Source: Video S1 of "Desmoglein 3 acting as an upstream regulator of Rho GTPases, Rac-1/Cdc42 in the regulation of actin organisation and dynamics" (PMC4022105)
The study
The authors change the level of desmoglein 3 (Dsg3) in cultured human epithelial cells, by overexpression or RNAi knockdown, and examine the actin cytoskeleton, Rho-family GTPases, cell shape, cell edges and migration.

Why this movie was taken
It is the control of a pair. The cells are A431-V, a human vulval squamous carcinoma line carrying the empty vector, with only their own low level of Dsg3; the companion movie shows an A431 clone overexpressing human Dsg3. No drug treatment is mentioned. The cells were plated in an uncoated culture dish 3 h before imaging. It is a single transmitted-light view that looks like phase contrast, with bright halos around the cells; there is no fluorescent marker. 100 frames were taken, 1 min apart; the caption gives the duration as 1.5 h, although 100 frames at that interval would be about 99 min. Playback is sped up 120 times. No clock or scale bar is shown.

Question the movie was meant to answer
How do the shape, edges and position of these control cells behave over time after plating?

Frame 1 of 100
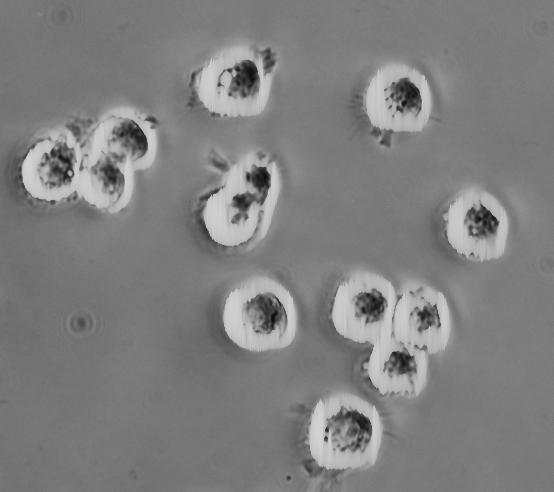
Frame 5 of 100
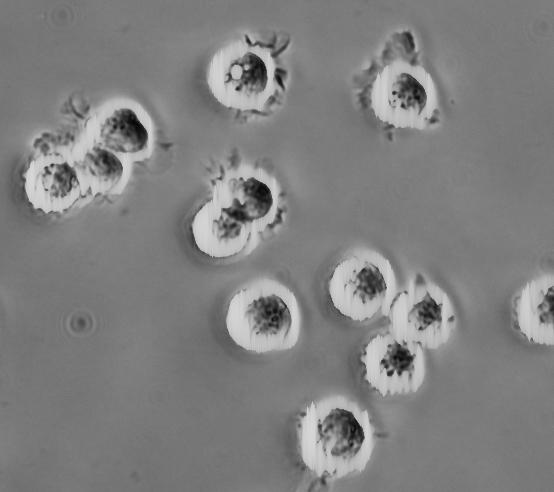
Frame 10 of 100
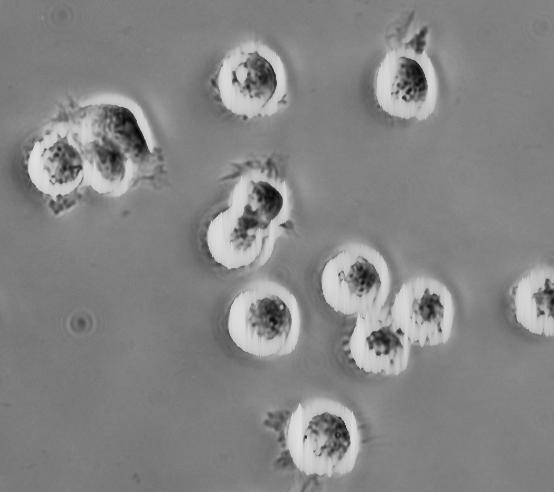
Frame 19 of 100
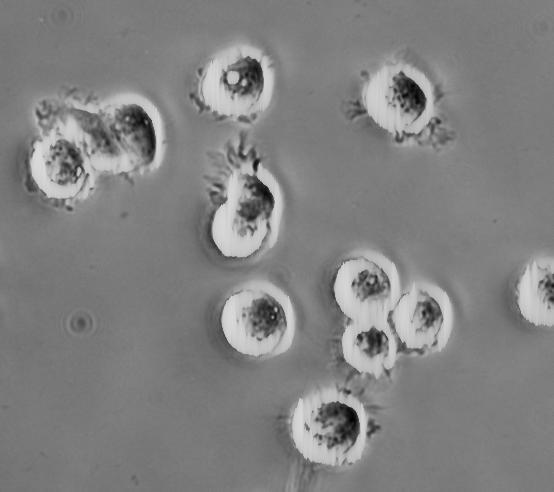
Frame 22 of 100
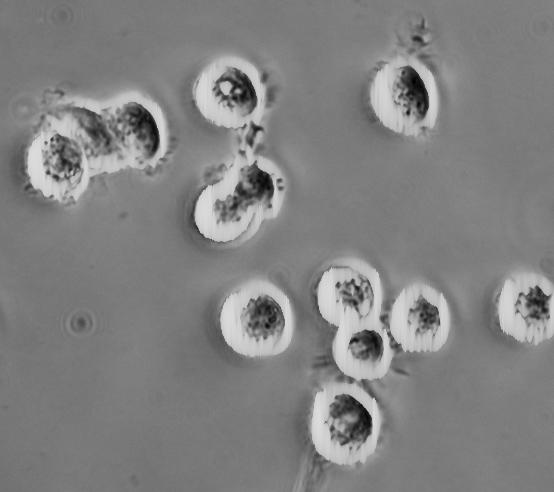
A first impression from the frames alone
A two-lobed body becomes a smooth round cell inside a second rim: possible cell-in-cell event. Frames: two lobes with separate dark masses (frames 1-20) change as the ruffling lobe thins to a crescent over the smooth lobe (34-47). By frame 49 a bright round body lies inside a thin dark line and an outer crescent, which persists to frame 100 while ruffles and spikes arise around the margin. Established: entosis can occur in weakly attached epithelial cancer cells and uses ROCK-dependent contraction. Inference: one cell may have wrapped or admitted another within about 50 min. Lying on top, or a domed single cell with phase shading, also fits.

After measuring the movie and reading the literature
Two-lobed cell body becomes round with rim
One two-lobed cancer-cell body rounded up within about 45 minutes and gained a second rim; the rim resembles the microscope's halo on single cells but is more complete, so one cell inside another is neither shown nor excluded.

What is untested comes first: nothing here can show which cell lies above, below or inside another. There is no membrane colour, nuclear stain or focal series, and the bright parts are saturated.

The change itself is real, in one body. In this control movie of A431 cells on a dish, it has a smooth bright lower lobe and a dark, ruffling upper lobe for about 25 minutes. From about frame 45 it is round, with a thin dark line and a bright crescent outside it, up to frame 100. Its outline shrinks to about 0.70 of the early area at three thresholds. One neighbour that divides on film grows by 1.23 on becoming two daughters. The target therefore starts with the footprint of a daughter pair and ends with that of one cell.

The reader took the second rim as a sign of wrapping. I find the evidence mixed. In favour of optics: the neighbour proved single by its division shows, by eye, a dark line with an inner bright sliver and outer crescent on the same side. A lone companion-movie cell shows a dark line between bright bands. The target's crescent stays at 27 degrees, SD 10, over 52 frames, close to the 25-32 degree shift of dark centres in three single cells. Halos are a known artefact of phase contrast. Against: the rim covers 51% of the target's edge, 30% of the companion cell and 11% of the dividing cell. In a scan of all isolated round cells, none of 7 other tracks in this movie matches the target's median, and their rim directions differ, although that measure also catches granules and ruffles. The target's rim also grew as the upper lobe vanished, and its dark core is less displaced. I put a mainly optical rim at 65%, not higher.

Where the upper lobe went is inference. The smooth lobe keeps nearly the same fitted radius, and the merger partly undid itself at frames 34-44. I favour two overlapping cells (43%), then one lobed cell or daughter pair drawing together (33%), then cell-in-cell (22%). No vacuole, crescent nucleus or lysis is seen.

The source paper uses the movie only for weak protrusion; the text passages, Figs 5-7, still strips and supplement text examined do not report the event. Entosis in adherent A431 is already described, in 1.5-2% of cells. If that is what happened, only the minute-scale view of one event would be new. The score is low because the case is single, unproved and of a known kind.

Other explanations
Single lobed cell, or just-divided or incompletely divided pair, drawing together, about 33%. For: final footprint equals one cell, one dark core visible at the end, reversible lobe. Against: two dark masses and one smooth, one ruffling lobe at the start; no division filmed; smooth lobe does not grow. Cell-in-cell/entosis, about 22%. For: two bodies become one in under an hour; rim more complete than in 7 of 7 other tracks; adherent A431 does entosis in 1.5-2% of cells with a first stage of about 1 h (PMC5624876; timing from MCF7, hourly images). Against: final footprint is that of one cell, though height is unknown; no vacuole or crescent nucleus seen; merging partly reversed at frames 34-44. Second cell left or lysed, about 2%: no debris or departing body seen.

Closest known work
Nearest: PMC5624876, passages opened: entosis in adherent A431 and MCF7, inner cells sometimes leave, and round cells sitting uncovered on other cells after brefeldin A. Same: cell line, adherent culture. Differs: enclosure proved by electron microscopy; time-lapse shown for MCF7. Left as new here: at most one unproved minute-scale sequence. PMC5505699, passages opened: mitosis-driven entosis in adherent epithelial cells after Cdc42 loss. Same: adherent epithelium. Differs: confocal proof, other lines. PMC5364506, passages opened: halo at object edges is a phase-contrast artefact. Same: optical effect. Differs: not these cells. PMC7563411 and PMC10907354, abstracts only: crescent outer nucleus and vacuole mark entosis; neither is seen here.

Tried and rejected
My claim that single cells explain the rim was too strong: the scan in a check did not find an equal rim in 7 of 7 other tracks of this movie, so it was narrowed. The same scan's directions disagree with a shared upper-right crescent but mix in granules and ruffles. First segmentation broke outlines open. Upper-middle track in a check jumped onto the target; values discarded. Ruffle count by sector was dominated by the dark lower-left fringe in every cell; unused. Dark-core count gave about 1 even where two masses are visible; it fails its positive case and is unused. A check was a syntax error. Some early circle fits are too large by eye, so the constant radius is moderate evidence.

